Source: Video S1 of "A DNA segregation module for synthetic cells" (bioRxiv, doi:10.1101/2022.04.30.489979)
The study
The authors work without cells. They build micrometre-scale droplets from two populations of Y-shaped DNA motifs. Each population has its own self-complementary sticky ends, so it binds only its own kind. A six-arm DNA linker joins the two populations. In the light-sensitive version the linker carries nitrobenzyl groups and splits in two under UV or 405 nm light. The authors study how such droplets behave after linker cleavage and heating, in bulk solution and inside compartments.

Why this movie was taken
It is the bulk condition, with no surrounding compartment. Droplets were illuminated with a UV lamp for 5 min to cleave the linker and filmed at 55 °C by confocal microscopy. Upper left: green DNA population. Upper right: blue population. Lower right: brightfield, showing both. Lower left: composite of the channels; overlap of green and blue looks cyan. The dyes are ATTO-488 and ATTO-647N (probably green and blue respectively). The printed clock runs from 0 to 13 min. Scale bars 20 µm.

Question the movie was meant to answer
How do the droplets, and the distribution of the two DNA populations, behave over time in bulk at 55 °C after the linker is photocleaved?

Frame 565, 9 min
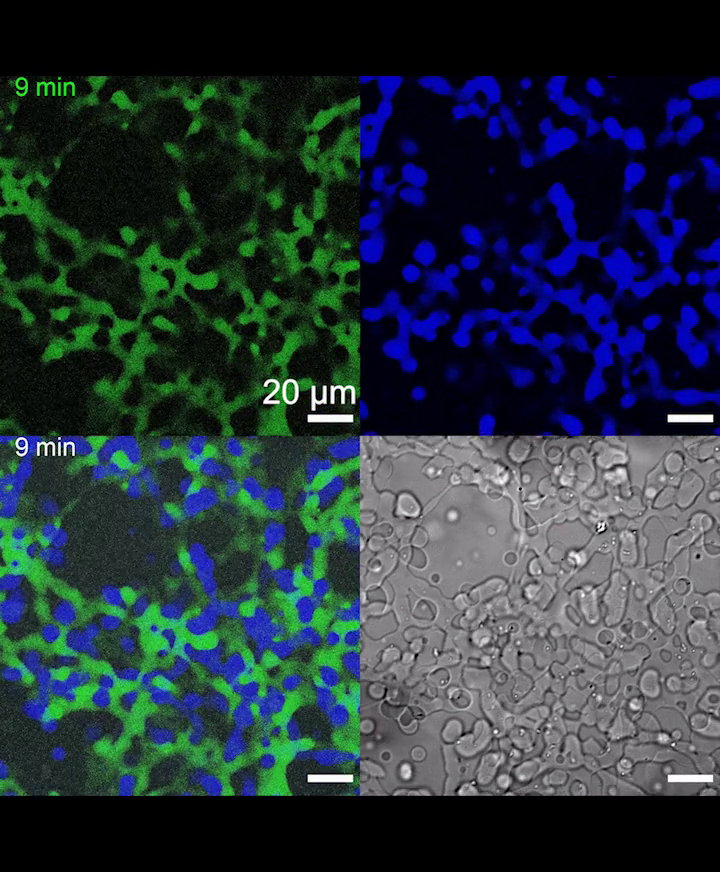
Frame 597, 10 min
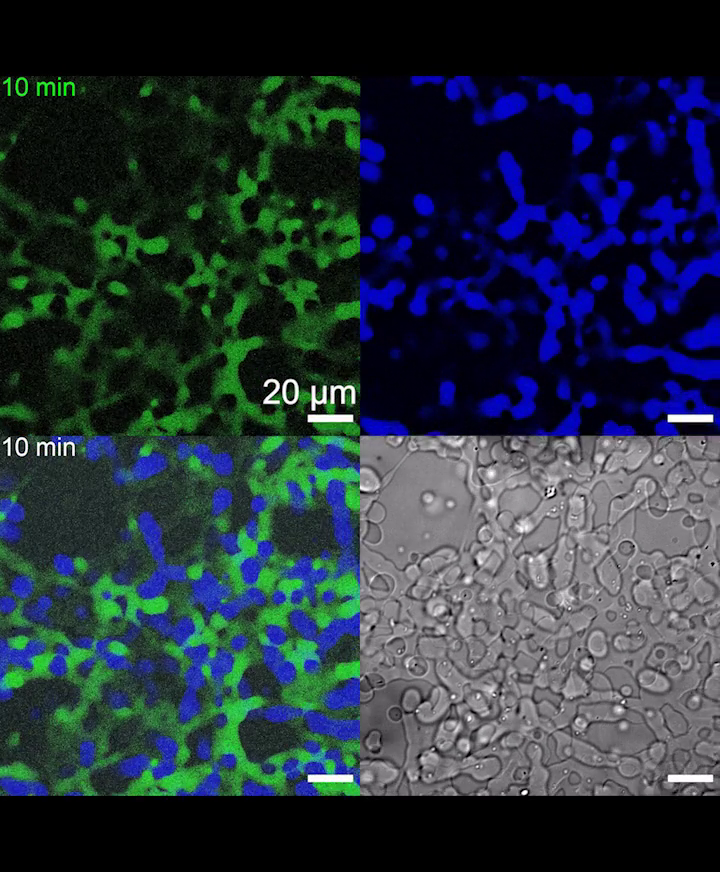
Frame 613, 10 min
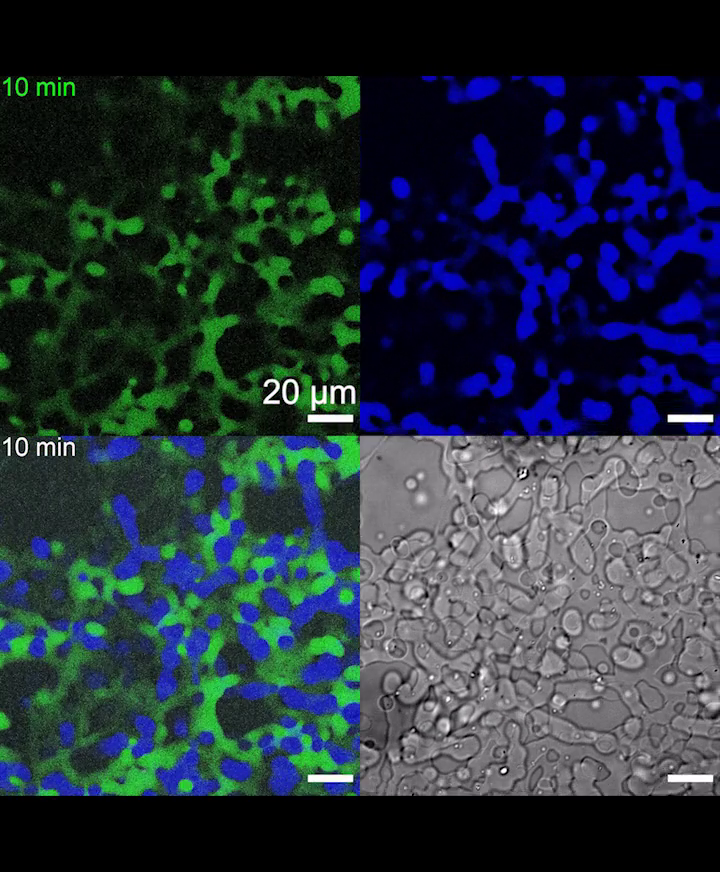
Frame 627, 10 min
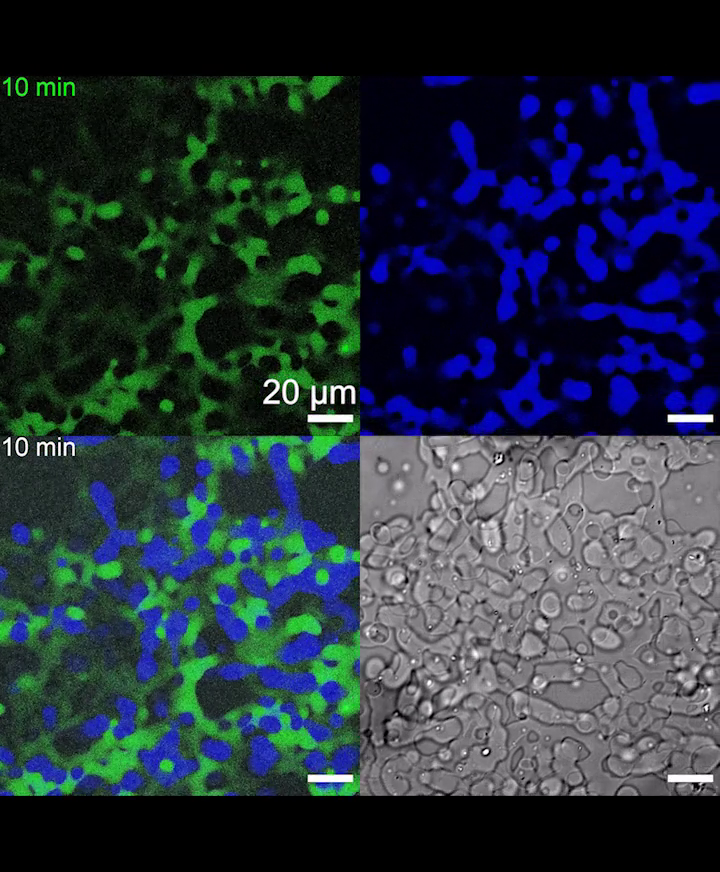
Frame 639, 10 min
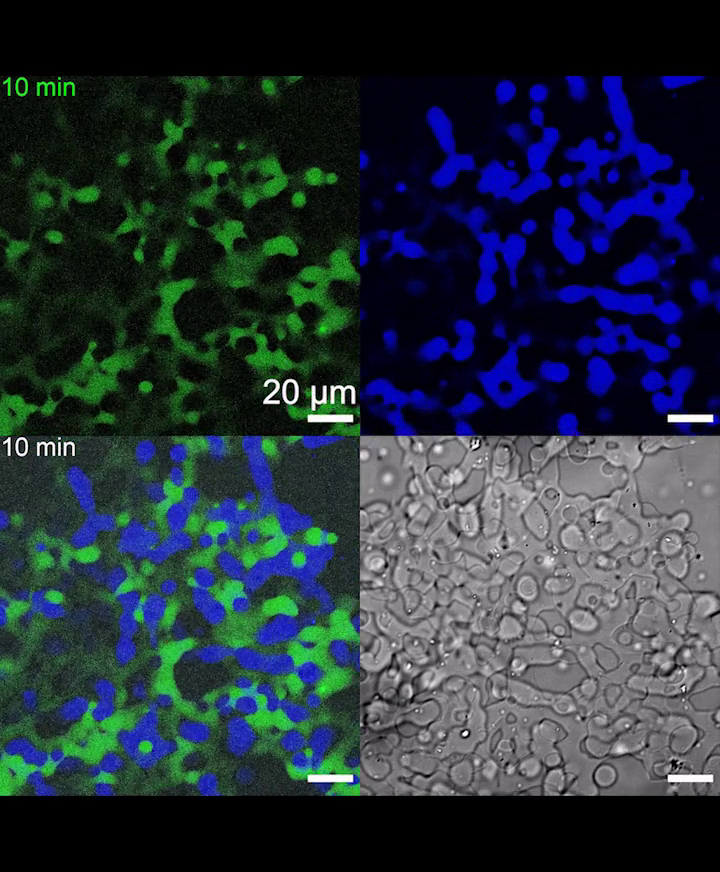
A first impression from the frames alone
Network contracts without motors, consistent with shrinkage toward a point roughly a millimetre away. Seen: from about 9 min the network moves steadily in one direction at about 1 µm/s. Brightfield spacings close by about 1% per 12 s, and free droplets lag behind. Inference: if shrinkage is uniform, speed divided by strain rate (about 1 µm/s over 0.0007–0.0013 per s) puts the stationary point roughly 1 mm away, far outside the field. A passive DNA liquid network may therefore be pulling itself in as one body over a scale hundreds of times its strand width, using interfacial tension alone. That resembles motor-driven gel contraction, but with no fuel. The background describes demixing, not bulk contraction. Flow, or a layer sliding on glass, could contribute.

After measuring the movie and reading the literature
A passive DNA liquid network contracts while sliding
In one movie, after two DNA liquids have separated, their connected network slides over the glass and shrinks by about a tenth of a percent per second although no motor or fuel was added; what pulls it was not tested.

Untested first: there is one movie, no chamber view, no tracer at known height, no z-stack and no change of interfacial tension. Cause and millimetre scale are therefore inference. Contraction inside this one field is seen.

After the linker is cut and the sample warmed, two DNA liquids demix and form a connected network. Until about 7.5 min it coarsens nearly in place. From about 8 min it moves to the upper left, rising from 0.35 to about 1.2 µm/s, while its linear contraction rate rises from 3.6e-4 to about 12e-4 per second. Speed increases linearly towards the free border in 3 of 3 windows. Green and blue match brightfield in 4 of 4 windows, so both liquids strain together. Tracked points lose 7-9% of their separation in 96 s, slightly less than the fitted rate predicts. A static mark moves 0.3 px or less from frame 301 to 803, excluding stage drift and zoom.

The contraction is not uniform in kind. Before frame 565 it was one-directional with shear; both directions shrink in 19 of 19 windows afterwards, but at 2:1, and rotation rivalled strain near frame 613.

Is the network carried by flow? All 8 free droplets with a measured distance moved slower than the network, 7 of them at a third of its speed or less. Against that, one droplet appears to have reached 0.89, and a decline with distance is weak. Depth is unknown, so wall drag remains a loophole. Transverse shrinkage up to a free edge is harder to explain by hauling from afar (inference).

Interfacial tension would suffice: published values for other Y-motif droplets allow strain rates about eight times the measured one or more (inference). That it acts, or acts alone, is not shown; the sheared onset leaves room for unpinning or a distant event.

The convergence point is loosely placed. Speed over strain gives 0.81-1.15 mm from frame 517 to 781, but the full fit spans about 0.4 to over 1.2 mm, from a field 0.16 mm wide.

The text read, Figs 1 and 2, and a keyword search of the supplement do not mention it; supplementary figure pages were not viewed. The other 3 movies have no open network. Contraction of this kind is known: colloidal gels retreat from a wall at about 3 µm/s, and mechanical relaxation governs simulated network coarsening. What remains new is the material: two demixed DNA liquids contracting together. Low-magnification imaging with beads at known heights would decide.

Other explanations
Solution flow (thermal convection, evaporation, leak) carrying the sheet: about 15%. For: heated sealed slit; free droplets drift broadly the same way, one at up to 0.89 of network speed. Against: 8 of 8 droplets with measured distance lag. Not excluded: droplets near a wall lag in any flow and their height is unknown.
Contraction started or steered by a distant event (unpinning, bubble, thermal gradient, tilt), tension being only part of the force: about 15%. For: one-directional strain, shear and rotation at onset, right side faster. Against: transverse shrinkage from frame 565.
Thermal or osmotic shrinkage of the DNA liquid, or loss out of plane: about 4%; droplet volumes and depth not measured.
Stage drift, zoom or focus: about 1%; static mark and matching channels.

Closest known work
Nearest: PMC10355138 (opened by passages). Colloidal gels detach from a capillary wall and contract with fluid expulsion; edge speed about 2 mm/10 min (3 µm/s), and for one gel velocity is highest near the edge. Same: motor-free contraction of a network from a free edge at micrometres per second. Left as new: the material, two demixed DNA liquids that strain together.
PMC7875975 (opened by passages): simulations where network coarsening is set by mechanical relaxation, limited by solvent permeation. Differs: simulation, no glass, no DNA.
PMC10044877 (opened by passages): fusion, viscosity and tension of Y-motif DNA droplets. Differs: pairs of droplets, other sequences and temperatures.
PMC11350047 (opened, keyword passages only): DNA droplet division; the keywords network, shrink and contract returned only reference-list passages.
PMC8641940 (abstract only): uniform dynamics in DNA nanostar gels.
The literature search was limited to 7 queries of titles and abstracts.

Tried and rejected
Stage drift and zoom: rejected by one static mark and equal strain in all channels.
Fixed-window tracking failed after about frame 640; redone with predicted displacement.
Automatic blob tracking kept mainly static marks and a slow doublet; replaced by seeded tracking. There, several seeds repeat the same droplet; tracks at 1.01-1.12 of network speed were taken as attached features by eye; and tracks starting at frame 681 near the scale bar may be biased low (droplet at 222,293, ratio 0.25, and a 0.12 track not counted). In the a check pictures the first is still slow at frames 765-791.
Drag falling with distance: withdrawn as a firm result (n = 8, weak; distances from one frame only).
Free droplets lacking the network's upward drift: withdrawn as an argument; several do move slightly upward.
Central-gap droplets, frames 541-577: 0.19-0.54 µm/s for 6 droplets against about 0.46-0.79 for the network; at least one nearly keeps pace. Not discriminating.
Release front: quadrants sped up together; none claimed.
Area fraction as density test: confounded by open solution entering the field.

